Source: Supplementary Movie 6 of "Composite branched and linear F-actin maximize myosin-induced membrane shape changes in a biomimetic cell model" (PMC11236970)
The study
The authors build a minimal, cell-free actomyosin cortex from purified proteins inside giant liposomes, and test how the architecture of the actin network (branched, linear or both) affects what myosin does to the network and the membrane. Myosin is held inactive by blebbistatin until 405 nm light inactivates the drug.

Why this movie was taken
It is the example of a mixed cortex, with branched actin nucleated by Arp2/3 (25 nM, activated by membrane-bound His-VCA, 1.5 µM) and linear actin nucleated by membrane-bound His-mDia1 (25 nM, with 0.1 µM profilin). Other movies show each type alone. The liposome, slightly deflated by osmolarity, was kept dark for over 10 min, then lit with 405 nm at each frame. Spinning-disk confocal images at the mid-plane. Panels, left to right: membrane (TopFluor lipid), actin (rhodamine-actin), overlay (membrane green, actin magenta). 6 s between frames, clock 00:00 to 02:00 (min:s). Scale bar 10 µm.

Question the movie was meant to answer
What, if anything, happens to the actin and to the membrane outline once myosin is light-activated in a liposome with this mixed cortex?

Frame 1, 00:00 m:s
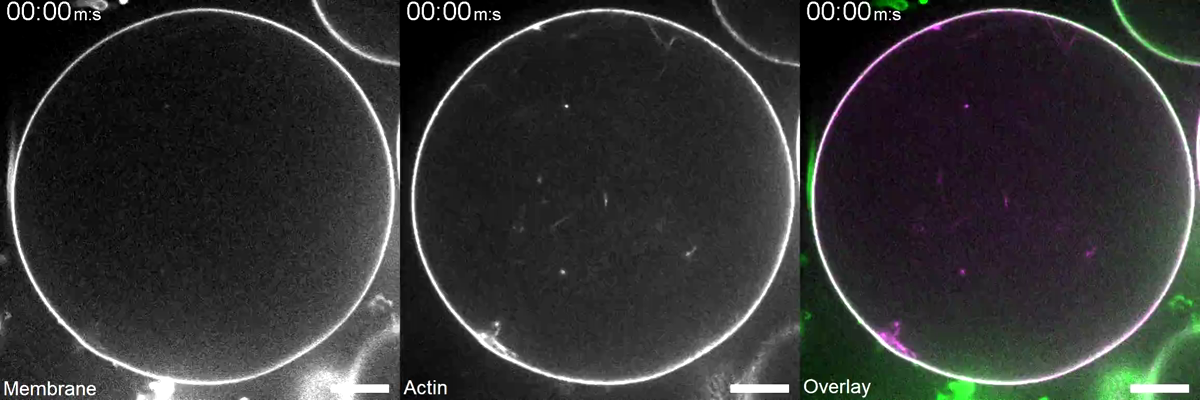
This giant liposome carries a minimal actin cortex on the inner face of its membrane. Membrane-bound VCA activates Arp2/3, which grows branches from existing filaments and makes a dense, short-meshed network. Membrane-bound mDia1, fed by profilin-actin, nucleates and elongates unbranched filaments. Both nucleators also tie actin to the lipid. Myosin II, not labelled here, can slide filaments past one another once 405 nm light inactivates blebbistatin. The experiment asks whether that force stays within the actin, tears it off the membrane and gathers it into clusters, or passes through the attachments to bend the membrane, which mild deflation should have given some slack.

At the start of illumination the cortex looks assembled and at rest. Rhodamine-actin forms a thin, nearly continuous shell that follows the lipid all around, so nucleation has been largely confined to the membrane. Only a few specks and short filaments or bundles lie in the lumen, probably actin that formed or drifted away from the surface. The shell is not perfectly uniform: one tangled actin clump sits against its inner face, and a few thin strands project inward elsewhere. The membrane is smooth and almost circular even beside that clump, so no force is visibly deforming it yet.

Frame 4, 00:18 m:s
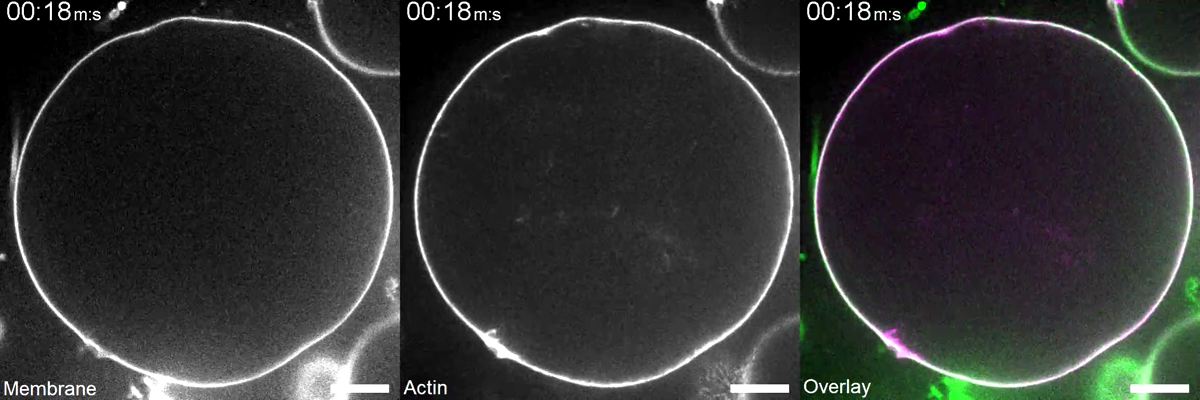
Myosin is probably now contracting the cortex, and its force reaches the membrane within seconds of illumination. The tangled clump responds first: by 6 s its loose strands have drawn into a denser, brighter mass against the shell, as expected if motors slide and bundle filaments together, and the lipid beside it starts to flatten. By 12–18 s this site is a distinct, sharp kink. A broader dent, about 0.2 µm deep, opens by 18 s beside a smaller actin thickening roughly opposite, and the thin strands that projected inward near there are no longer seen, drawn in or out of focus.

Actin stays on the lipid at all these sites, so the attachments are holding and contraction bends the membrane rather than peeling the network away. The local dents suggest uneven tension, probably with linear filaments carrying pull between branched, membrane-anchored regions, though the movie cannot separate the two networks. Deflation alone could permit such shapes, but their onset with light and their association with actin thickenings favour myosin. The luminal specks have faded or moved, possibly just drifting out of focus.

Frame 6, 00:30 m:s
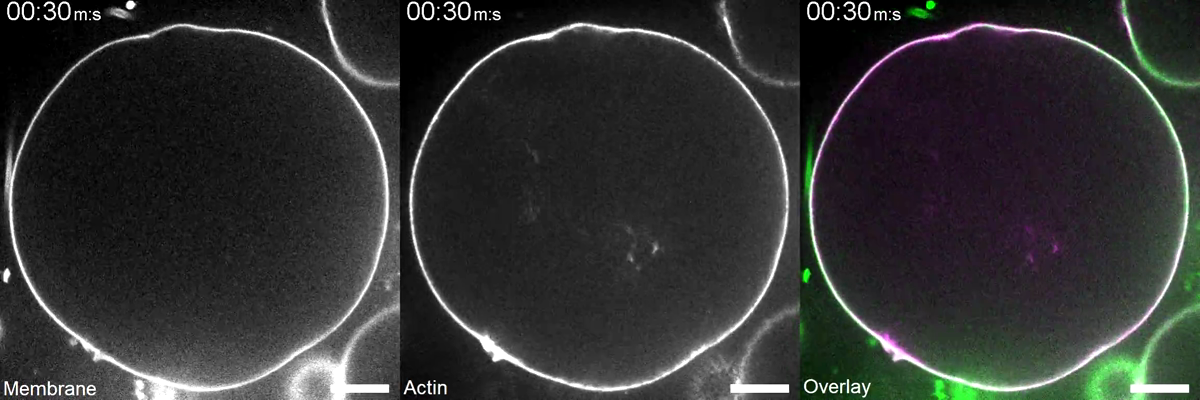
The actomyosin cortex keeps tightening while staying bound to the membrane, and the main change has moved to the side opposite the clump. The dent beside the smaller actin thickening nearly doubles in depth, from about 0.2 to 0.3–0.4 µm, and a second dent of about 0.2 µm opens a few micrometres away, so the membrane between them stands out as a bump. Actin signal on this indented side is now at least 20% above its start, while the shell between the bump and the flattened flank has lost 10–20%, much more than the lumen has dimmed. Cortical actin is therefore probably being pulled along the membrane toward the dents, though no flow is resolved directly.

At the main clump, the last loose strands projecting into the lumen have shortened into the dense mass on the shell, consistent with myosin reeling in filaments. The lipid there is crumpled, with a small outward knob that also contains actin. My guess is that contraction along the surface gathers slack membrane into a fold.

The shell remains continuous and the diameter barely changes, so force reshapes the liposome locally rather than constricting it as a whole. Luminal bundles reappear, then look like a loose group of spots, by drift through focus or clustering by myosin.

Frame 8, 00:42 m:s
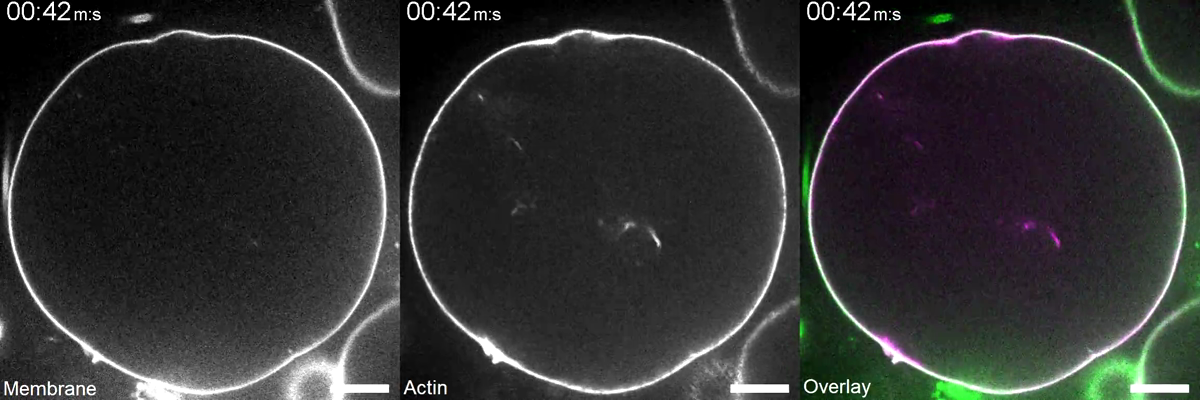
The cortex is still contracting on the side opposite the main clump, where it keeps bending the membrane. Both dents beside the bump deepen, the first to about 0.4–0.5 µm and the second to almost as much, and a new actin thickening forms in the second. The bump thus lies between two actin-rich dents, as expected if contracting patches pull the membrane in and leave the stretch between them bulging. Actin goes on rising at the dents and falling in the shell between the bump and the flattened flank, which supports gathering of cortical actin. The kink and knob at the main clump already hold their shape, so this site has reached balance earlier. The flattened flank gains a slightly sharper corner, a small change. The shell stays continuous on the lipid.

In the lumen, the loose group of actin spots gives way to a brighter, short curved bundle over 12 s, and several fine strands appear between it and the shell. Myosin may be gathering and aligning unanchored filaments, but rotation or drift into focus could look the same. Because no gap opens in the shell, this actin need not have been torn from the cortex.

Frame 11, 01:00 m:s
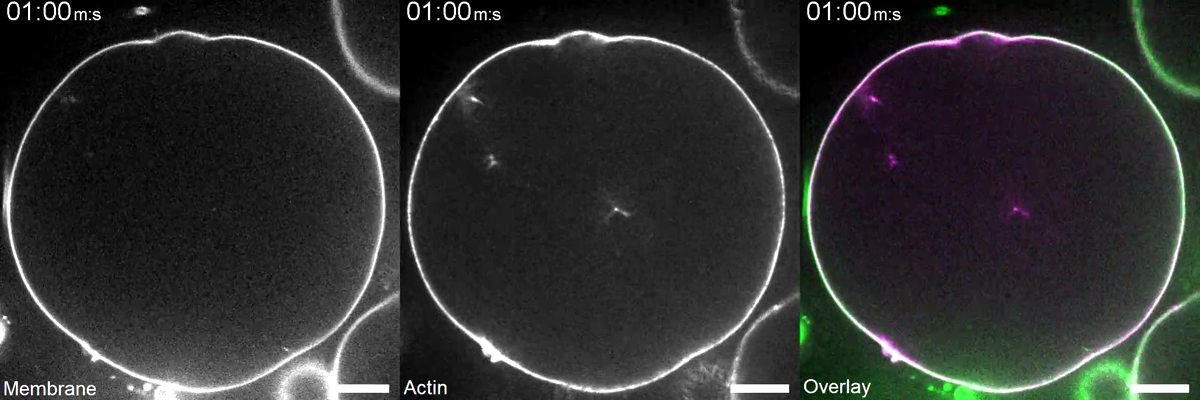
The membrane-bound cortex finishes most of its reshaping now, while the luminal actin becomes the more mobile part. The second dent beside the bump deepens to about 0.55 µm, passing the first, which no longer changes much. Cortical actin there is about 30% above its start, and the shell between the bump and the flattened flank is about 20–25% below, against less than 10% dimming in the lumen. The clump and its knob barely change. The flattened flank loses its sharp corner, leaving a small lipid speck just inside it.

In the lumen, over 18 s the long curved bundle fades and the central actin ends as a short, compact, slightly branched cluster. The scattered strands nearer the flank become two brighter foci, one close to the shell. The other moves about 5 µm nearer the shell, and the central cluster shifts a few micrometres in that direction.

This shared movement makes random drift a weaker explanation than before. The dents and clump keep their places around the shell, so the liposome as a whole is not turning. Myosin is probably compacting loose filaments and perhaps reeling in a strand anchored at the cortex, but flow within the lumen remains possible. There is still no sign of actin peeling off the membrane in this plane.

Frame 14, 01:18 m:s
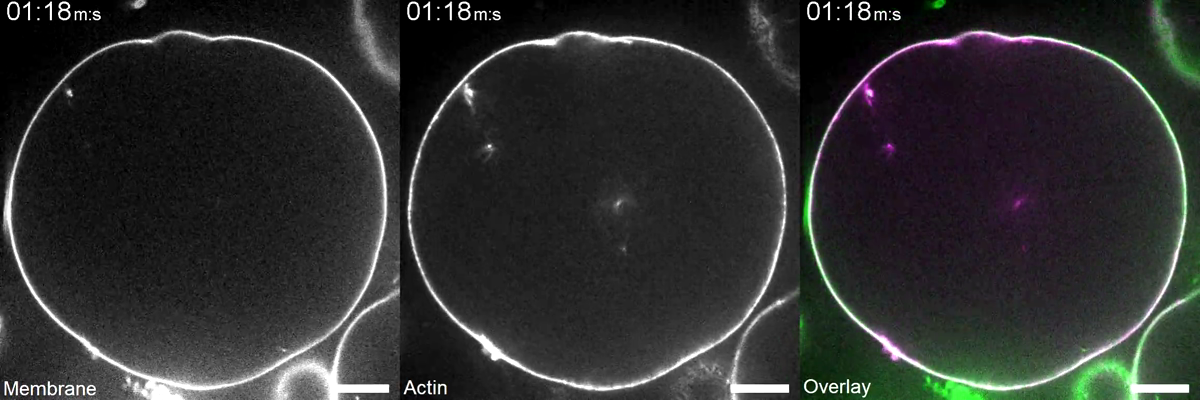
The foci next to the flank keep drawing toward the shell, while the anchored cortex has now nearly reached a standoff: the dents beside the bump no longer deepen. The nearer focus extends up to the inner face of the shell, becoming brighter and elongated. The second follows by a micrometre or two, and a faint actin trail now lies between them. Myosin shortening a strand anchored at the cortex would explain this, but flow or rotation could too.

The nearer focus also carries a lipid spot that was faint before and is now distinct. The second focus shows hardly any lipid signal despite being bright in actin, so leakage between channels is unlikely to explain it. This actin is probably bound to a bit of membrane, perhaps a small vesicle or inward fold held through the lipid-bound nucleators. The central cluster loses its sharp branches and blurs, with a small new speck beside it, more likely leaving focus than disassembling.

Beside the bump, a short actin streak appears just inside the shell, hinting at continued local rearrangement. At the main clump the lipid of the outward knob abruptly fades and shrinks, though actin still marks it, so this fold may be relaxing or leaving focus. The shell remains continuous.

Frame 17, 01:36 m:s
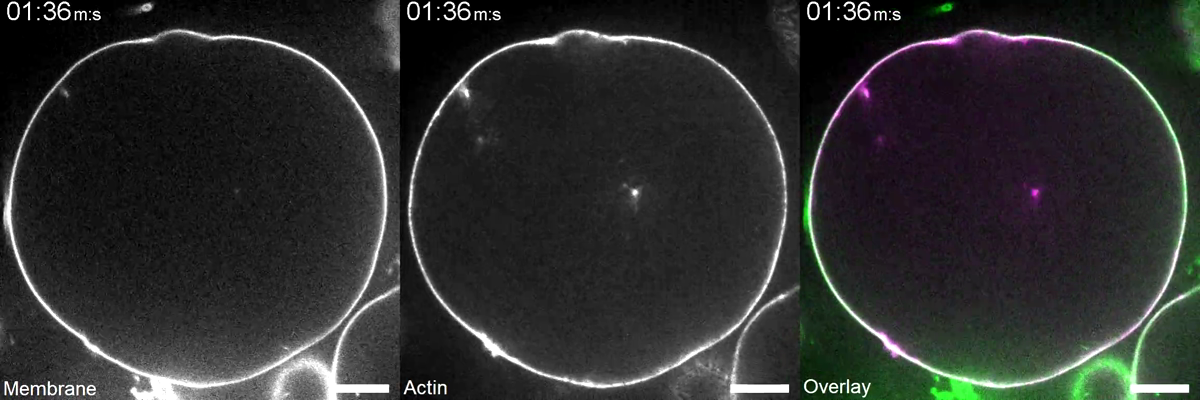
The luminal actin now behaves as two independent groups, while most of the membrane-bound cortex is at a standoff. Next to the flank, the elongated focus shortens against the inner face of the shell, as expected if myosin is still compacting it or drawing it in. Its lipid spot stays with it but dims. The second focus comes almost 2 µm closer to the shell, as fast as before, and fades into a smear, probably leaving focus.

The central cluster re-brightens into a compact focus with faint arms, which supports the earlier reading that it had blurred rather than disassembled. It drifts about 3 µm away from the flank, weakening the earlier suggestion of a shared pull toward that cortex. The speck beside it disappears, either merging or leaving focus. A very faint lipid spot now marks this cluster; for so weak a signal, channel leakage could be the source.

The shell stays continuous and the bump with its two dents holds its shape. At the main clump the outward lipid knob has almost gone, leaving a small step in the membrane beneath the actin, so this site still changes. The flattened flank, facing neighbouring liposomes, is now nearly straight.

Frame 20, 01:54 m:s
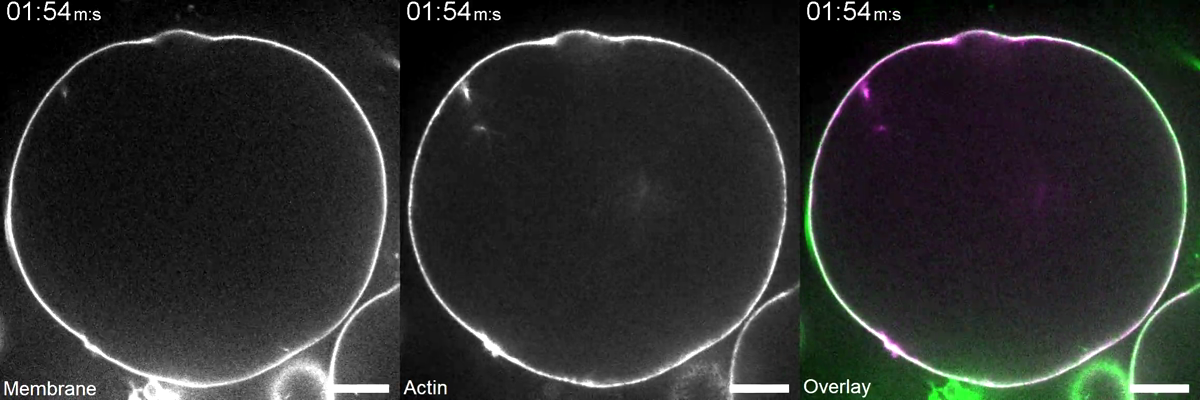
The mixed cortex stays close to a standoff almost two minutes into illumination: its shell is unbroken on the lipid, and the bump with its flanking dents keeps its shape. Whatever force myosin still generates is apparently balanced there, since most of the membrane reshaping happened in the first minute. At the main clump the membrane now forms a small step in place of the earlier lipid knob, and the step is slightly sharper. The lipid speck inside the flattened flank remains.

The larger movements are in luminal actin. The second focus near the flank sharpens from a smear into a small core with fine arms, supporting the earlier view that it had left focus. It also moves about 2 µm over 18 s toward the focus at the shell, which stays put with its lipid spot. Myosin could be shortening a link between them, though none is clearly visible and drift remains possible. The core-and-arms form resembles the asters that myosin makes in formin-nucleated networks on flat membranes (PMC9669029).

The central cluster drifts another 1–2 µm and spreads into a faint haze, and its lipid spot vanishes with it. Since it has blurred and returned before, defocus is likelier than disassembly.

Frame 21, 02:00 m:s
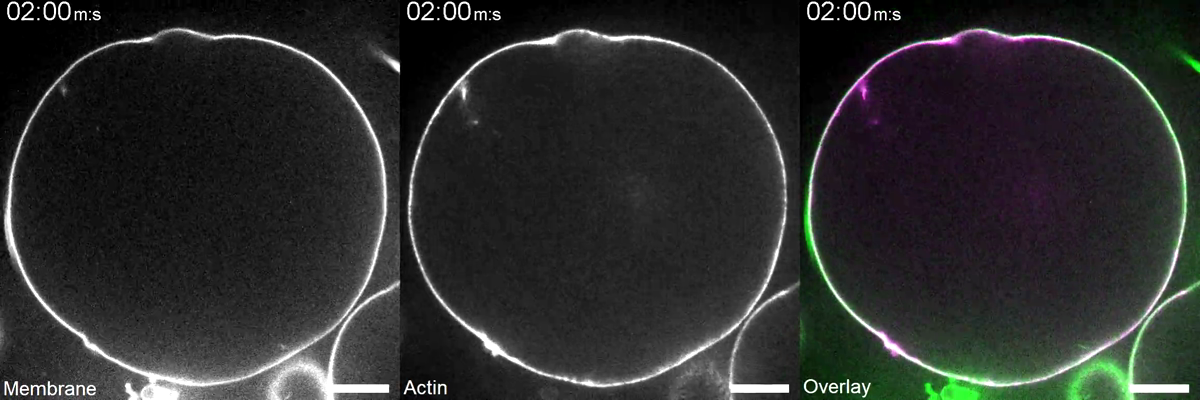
The two actin foci near the flank are probably joined and still being drawn together, while the membrane-bound cortex holds its standoff. The outer focus moves about another 1 µm toward the one at the shell and loses its fine arms, and a faint actin tail now bridges most of the gap. This tail strengthens the idea of a strand being shortened by myosin, though one focal plane cannot exclude rotation bringing it into view. The shell-side focus and its lipid spot barely move, as expected of an anchored end. The central cluster fades to a trace, probably by further defocus.

The bump with its two dents, the membrane step at the main clump and the straightened flank persist on an unbroken shell. Actin remains about a quarter above its start at the dents and about a quarter to a third below it between the bump and the flattened flank; dimming of the dye explains only part of that loss. Over two minutes, then, this mixed cortex bent its membrane locally, mostly within the first minute, gathered actin at the deepest dents, and held those shapes without visibly peeling off or collapsing into one cluster. That fits myosin force passing through firm attachments, but separating the roles of the branched and linear networks requires the single-nucleator movies.

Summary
Membrane-bound VCA activates Arp2/3 to build branched actin and membrane-bound mDia1 builds linear actin, so the liposome carries a mixed cortex tied to its lipid. Light inactivates blebbistatin and frees myosin to slide and bundle filaments. At 00:00 the cortex is a nearly even shell on an almost circular membrane, with one loose actin clump against it. The clump compacts from 00:06, and the adjacent lipid kinks by 00:18, with a small outward knob. On the roughly opposite side, two dents open from 00:18 and deepen to about 0.5 µm by 01:00, leaving a bump between them. Actin increases by about 30% at these dents while it falls by 20–25% in the shell between the bump and a flattened flank. Actin stays on the lipid throughout.

From about 01:00 the dents and bump largely hold, probably because contraction is balanced by membrane tension, anchoring and network stiffness, none of which was measured. The lipid knob fades from 01:18 and leaves a small step. Later movement is mainly in luminal actin: two foci near the flank draw closer to each other and to the shell until 02:00. The central cluster repeatedly blurs and sharpens, probably moving through focus.

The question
After illumination, actin compacts and gathers locally and the circular membrane acquires lasting dents and a bump while the actin stays attached. There is no wholesale peeling or collapse into one cluster. The mid-plane area falls about 6%, perhaps partly because focus drifts. The 00:00, 00:30 and 01:00 frames show the change, and 01:00 to 02:00 show its persistence.

The movie answers clearly what happens in this plane, but only partly why. Myosin is unlabelled and this movie has no dark period. In Movie 1, which varies myosin, the least contractile liposome (presumably the one without myosin) keeps an unchanged actin network under the same light, which favours myosin as the cause. The Arp2/3-only liposome of Movie 2 and the mDia1-only liposome of Movie 4 stay circular, although mDia1 actin gathers into clusters. A second mixed liposome (Movie 7) also dents. Both architectures together therefore seem needed to bend the membrane, on few examples. The flattened flank lies beside neighbouring liposomes, so contact may contribute there.

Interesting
1. The deepest dents form beside a small actin thickening, not at the large starting clump, and gain actin while another part of the shell loses it. Myosin may drive cortical flow toward the dents; a mixed liposome in Movie 8 also gathers actin on its bent side as its far side empties. Moderately sure of the redistribution, less of flow, because the signal is partly saturated and the dye dims. Test: track actin speckles in 3D with labelled myosin.

2. Reshaping nearly stops after about a minute. The cortex may be balanced against tension, or myosin may have stalled or run out of movable actin. The plateau is clear; its cause is not. Test: vary deflation and ATP, re-add blebbistatin insensitive to light, or cut the cortex with a laser and look for recoil.

3. Luminal foci approach the shell, and the nearer one carries a lipid spot much stronger than other foci of similar actin brightness. Myosin may be shortening a strand joined to the cortex, with membrane bound to the actin. Low to moderate confidence, since drift and local rotation remain possible. Test: fast volumetric imaging, single-dye controls, and illumination without myosin.

